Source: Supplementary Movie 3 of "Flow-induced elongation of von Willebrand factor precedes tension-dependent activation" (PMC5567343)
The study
The authors tether single molecules of VWF, a very long blood-clotting protein made of many linked monomers, to the wall of a microfluidic channel. They switch flow on and off and image VWF shape together with the platelet receptor fragment GPIbα, to study how flow affects the two. There are no cells; both are purified recombinant human proteins.

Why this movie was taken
It is the two-colour example of the flow experiment. VWF carries Alexa Fluor 488 (green); free GPIbα in the solution carries Alexa Fluor 647 (magenta). Imaging is TIRF, which lights only a thin layer near the wall. Conditions are 20 nM GPIbα and 10 mM NaCl. Flow alternates on and off; the printed label gives wall shear stress (dyn cm⁻²) and a clock in seconds. Exposures of 10 ms were taken every 300 ms. The last frame of 126 reads only 3.9 s, so the clock probably restarts at each flow change. Scale bar 5 µm.

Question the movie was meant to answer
Do the shape of tethered VWF and the GPIbα signal on it change with wall shear stress, and if so when, at which stresses and where along the molecule?

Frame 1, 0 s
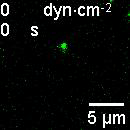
Von Willebrand factor (VWF) is a very long chain of disulfide-linked monomers, each with an A1 domain that can bind GPIbα on platelets. From other work, VWF circulates as a loosely collapsed coil with low affinity for GPIbα. High shear or elongational flow can pull the coil open, and tension along the chain is thought to relieve inhibition of A1 by its flanking sequences, so that platelets are captured where a vessel is bleeding. Here one end or a few points of the chain are probably held at the wall, so drag on the rest would build tension, greatest near the tether. The experiment asks whether stretching and GPIbα binding occur together or need different stresses. The low salt probably strengthens the largely electrostatic A1–GPIbα contact, making binding easier to see.

At zero shear stress, the tethered VWF is compact: its label is gathered into one spot about 1 µm across, with no extended tail. Blur contributes to that width, so the coil could be smaller. GPIbα shows no clear accumulation on it, although 20 nM is in solution; unbound receptor diffuses too fast to form a spot. Most A1 sites therefore appear unoccupied, though a few bound receptors could go undetected.

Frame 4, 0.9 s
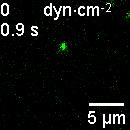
Without flow, VWF stays collapsed and GPIbα does not gather on it: over 0.9 s at zero shear stress the molecule remains a single compact spot in the same place, and its outline varies only as much as noise in such short exposures would produce. The fixed position fits a molecule held at the wall, since an untethered coil would probably have diffused micrometres away or out of the thin illuminated layer in this time.

Thermal motion must still be rearranging the chain within the coil, probably faster than the 300 ms sampling and on a scale finer than the blur, but these fluctuations do not throw out a visible tail. The lack of GPIbα signal across successive frames makes it less likely that one badly timed exposure missed stable binding, although brief or sparse binding could still escape detection. This steady state is the baseline for judging the response to flow.

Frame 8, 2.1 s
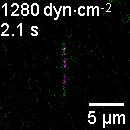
Flow has pulled the collapsed VWF into a taut thread and allowed GPIbα to bind within a single 300 ms sampling step. By the first frame at 1280 dyn cm⁻², VWF reaches about 7.5 µm downstream of its original position, which marks the tethered end; its length then barely changes up to 2.1 s, suggesting that drag and chain elasticity quickly balance. VWF's label dims as the same monomers are spread over a longer line.

GPIbα is already on the thread in that first frame, so any lag between stretching and binding is unresolved. It concentrates in interior patches, where VWF signal is weak, arguing against bleed-through. Tension there has probably exposed A1. The downstream tip is mostly free of GPIbα from 1.5 s, consistent with low tension at a free end. The upstream end also carries little at first, although tension should peak near the tether; perhaps several wall contacts shield some chain there from load. Patch brightness varies between frames, but receptor exchange cannot be separated from noise.

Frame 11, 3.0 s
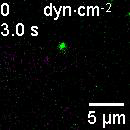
VWF captures much more GPIbα late in the pull without lengthening further: receptor signal is roughly level from 1.2 to 2.1 s, then more than doubles by 2.4 s and holds at 2.7 s, while VWF stays about 7 µm long. Elongation thus settles well before binding does. The rise comes as one jump rather than a steady climb, so receptor arrival on A1 held active by tension is probable, but a fluctuation or delayed activation of more A1 would look similar.

GPIbα now reaches almost to the tether, which weakens my earlier suggestion that wall contacts shield that end. It also spreads downstream to within roughly 0.5 µm of the free tip, so only the lowest-tension end remains empty. A narrow gap near mid-chain persists although VWF's label shows chain there.

By 3.0 s, with shear stress at zero, VWF has recoiled to a compact spot at its tether, probably driven by chain entropy and attraction between monomers. Its label brightens again, so the earlier dimming was mostly spreading, not bleaching. GPIbα has vanished from it, although retained receptor would have been concentrated in the coil. Release therefore took under 300 ms, probably because unloaded A1 returns to its inhibited state and bound receptors dissociate quickly.

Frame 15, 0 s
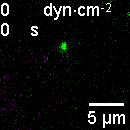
VWF has settled back into its unloaded state: after recoiling it remains a single compact spot at its tether throughout 3.0–3.9 s and when the clock restarts at zero shear stress. Both the tether and the chain appear to have survived the pull, because the molecule has not moved away and its label shows no lasting loss. Recoil was therefore already complete at this resolution by 3.0 s, with no slower compaction visible afterward.

GPIbα does not gather on the coil again, although free receptor is presumably still present, so A1 sites probably stay inhibited or bind too briefly to detect. A faint, intermittent GPIbα signal 2–3 µm from VWF is more likely background or receptor stuck to the wall.

The clock restarts here without a flow change, correcting the earlier assumption: it probably marks a new 14-frame off–on–off cycle. Whether VWF has fully reset can be judged only when it is stretched again.

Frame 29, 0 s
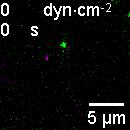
VWF has repeated the whole response at a lower load, so its first stretch caused no visible lasting change. At 960 dyn cm⁻² it again extends from the same tether, to about 7 µm, barely shorter than at 1280. The chain is probably near its extension limit, where a one-quarter drop in drag costs little length.

GPIbα again binds only the stretched VWF. It is already abundant in the first flow frame, peaks at 1.5 s when it covers most of the thread, then falls to roughly half that by 2.4 s and is brightest in a patch toward the downstream end at 2.7 s. Binding that falls under constant load, where it jumped late at 1280, suggests bound receptors turn over, although noise in such short exposures adds to the swings. The mid-chain stretch left empty at 1280 mostly carries receptor here, so its A1 domains can still bind. The last 1.5 µm or so at the free end stays nearly unoccupied, more than the roughly 0.5 µm late in the 1280 pull, supporting a tension requirement for A1.

With flow off, VWF is again compact and without detectable GPIbα. The receptor signal about 3 µm away recurs at the same place, favouring a sticky wall site.

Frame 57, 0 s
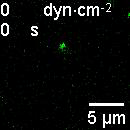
VWF responds to two further loads, and GPIbα binding falls steeply between them although the chain's shape hardly changes. At 720 dyn cm⁻² VWF reaches nearly 7 µm and carries abundant GPIbα from the first flow frame, strongest near the tether and over the next 2–4 µm. About the last 2 µm is mostly bare. VWF's label is dense there, probably chain still loosely coiled under little tension, so the boundary of sufficient tension has moved toward the tether.

At 640 VWF again extends to nearly 7 µm, but GPIbα averages only about a quarter of its level at 720. It is barely detectable in the first flow frame, forms one patch at 1.5 s, rises at 1.8 s, falls back at 2.1–2.4 s and rises again at 2.7 s. This is fluctuation rather than steady accumulation. Where receptor does bind, it again leaves about the last 2 µm empty.

An extended shape alone therefore does not set how much receptor binds. An 11% lower stress might explain a fourfold loss if A1 activates sharply with tension, but chance binding or less available receptor is also possible. VWF's label dims by about 30% from 720 to 640, and the nearby wall spot is not seen at 640, so weaker detection may contribute.

After each pull VWF is compact and free of detectable GPIbα by 3.0 s.

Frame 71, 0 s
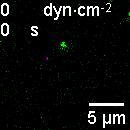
VWF still unravels and recruits abundant GPIbα at 480 dyn cm⁻², where drag falls to three-eighths of the highest load, but binding is confined to the tethered side. The chain reaches about 6–6.5 µm, so uncoiling is only slightly reduced. GPIbα occupies roughly the upstream 3.5–4.5 µm from 1.2 to 2.7 s, while the last 2 µm or so carries little, although VWF's label is dense there, probably relaxed chain. Tension summed from the free end back to the tether would explain this boundary, which lies closer to the tether than at 960 or above.

GPIbα is plentiful in the first flow frame and averages more than three times its level at 640, on a slightly shorter chain. Lower tension therefore cannot explain the sparse binding at 640; chance, receptor supply or detection in that cycle is more likely. This recovery also shows that repeated pulling had not destroyed A1's ability to bind.

VWF is compact and free of detectable receptor by 3.0 s. From 3.3 to 3.9 s a GPIbα signal 3–4 µm away, probably receptor at or near the wall, is visible while VWF carries none, so its continued lack of receptor is not failed detection.

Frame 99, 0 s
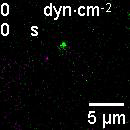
VWF crosses from binding GPIbα to not binding it while remaining extended, so stretching and receptor capture come apart. At 320 dyn cm⁻² the chain reaches about 4.5–5 µm, and in the first flow frame GPIbα coats only the 2–2.5 µm nearest the tether, where tension should peak; the dense downstream part stays bare. By 1.5 s nearly all that receptor has gone although flow continues and VWF remains stretched, with only faint traces near the tether at 1.8 and 2.7 s. Bound receptor can therefore leave without recoil, probably because tension there hovers near the level A1 needs, so binding is brief and not replenished.

At 240 VWF still opens to about 4.5–5 µm, roughly two-thirds of its length at 1280 under less than a fifth of the stress. Its label is denser toward the free end, as expected where low tension leaves chain slack. GPIbα is undetectable throughout, even near the tether. A1 probably needs more tension than opening the coil does, and in this molecule the limit for visible binding lies close to 320, though sparse or very brief binding could be missed. The receptor spot beside VWF is only faint in this cycle, so it is a weak control for detection.

After each pull VWF is compact again by 3.0 s.

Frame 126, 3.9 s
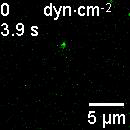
VWF still opens at 160 and 80 dyn cm⁻², but GPIbα does not bind along it, reinforcing that uncoiling and A1 activation are separate steps. At 160 the chain reaches about 4 µm with no detectable receptor until 2.7 s, when one small GPIbα spot appears at the tethered end in that frame only. Tension should be greatest there, so this may be a brief capture by A1. It may equally be receptor touching the wall, since a similar flicker appeared beside the unstretched coil earlier in the cycle.

At 80 the chain reaches about 3–3.5 µm by 1.2 s and lengthens little afterwards. That is nearly half its length at 1280 under one-sixteenth of the stress, so VWF uncoils readily at low force and stiffens as it straightens, probably like an entropic spring. No GPIbα builds up even near the tether, where tension is probably too low to free A1. The wall spot, seen at 0, 0.3, 1.2 and 2.1 s, makes complete loss of receptor detection less likely. Stress only fell through the series, so lost binding competence at the end cannot be fully excluded without a return to high stress.

With flow off, VWF is compact again by 3.0 s after both pulls and remains so at 3.9 s, so its tether and elastic recoil survive.

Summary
VWF behaves as a force sensor with two separable steps: flow uncoils the chain, and sufficient tension then probably frees A1 to bind GPIbα. The movie holds nine 14-frame cycles, each with flow from 1.2 to 2.7 s, at descending stress. Without flow, VWF is a compact coil about 1 µm across with no detectable GPIbα. At 1280 dyn cm⁻² it reaches 7–7.5 µm within one 300 ms step and binds GPIbα, whose signal more than doubles between 2.1 and 2.4 s. At 960, 720, 640 and 480 VWF still reaches 6–7 µm and binds receptor, though only weakly and intermittently at 640, and its free end stays bare. At 320 (4.5–5 µm) GPIbα coats the tether side in the first flow frame and is nearly gone by the next. At 240 (4.5–5 µm), 160 (about 4 µm) and 80 (3–3.5 µm) VWF opens with no receptor along it, apart from one single-frame spot at the tether at 160. By 3.0 s in every cycle VWF has recoiled and carries no detectable GPIbα. The final frame shows it still tethered and compact.

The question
Largely answered for this one molecule. VWF lengthens at every stress, including 80, whereas sustained GPIbα binding needs 480 or more, is fleeting at 320 and is absent at 240, placing the limit near 320. Flow frames at 1.2–2.7 s show both responses, and 3.0 s shows their reversal. Binding is confined to chain upstream of a boundary that moves toward the tether as stress falls: about 5.5–7 µm from it at 1280, 5.5 at 960, 4–5.5 at 720 and 640, 3.5–4.5 at 480 and 2–2.5 at 320. This fits tension that is zero at the free end and rises toward the tether. Other single-molecule work likewise found that binding needs tension as well as elongation, half-maximal near 20 pN (PMC9084892). Tension and A1 state are not measured here. The amount bound does not fall smoothly, since 640 binds less than 480. Kinetics are limited by 300 ms sampling, and stress never returned to a high value.

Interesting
1. GPIbα leaves a gap near mid-chain throughout 1280, and a dip recurs near there at 720 and 640, but at 960 the stretch is mostly filled. Its A1 domains can therefore bind; they may activate less readily or be empty by chance. Low confidence. Repeated pulls at one stress, averaged along the chain, would separate these.

2. GPIbα leaves within about 300 ms of unloading, and at 320 it also leaves extended VWF while flow continues, even at low salt, which should favour binding. Recoil is thus not required for release; loss of A1 activation or a short-lived bond could cause it. Loss is clear; mechanism uncertain. Washing GPIbα out during sustained flow, with faster imaging, would compare release from taut and relaxed VWF.

3. VWF keeps nearly half its 1280 length at one-sixteenth of the stress. A soft coil that stiffens when straight could prime VWF at low shear while reserving binding for higher force. Moderately confident; renewed binding at 480 after sparse binding at 640 argues against simple progressive fatigue. Ascending and descending stress series on many molecules, at physiological salt, would test this.

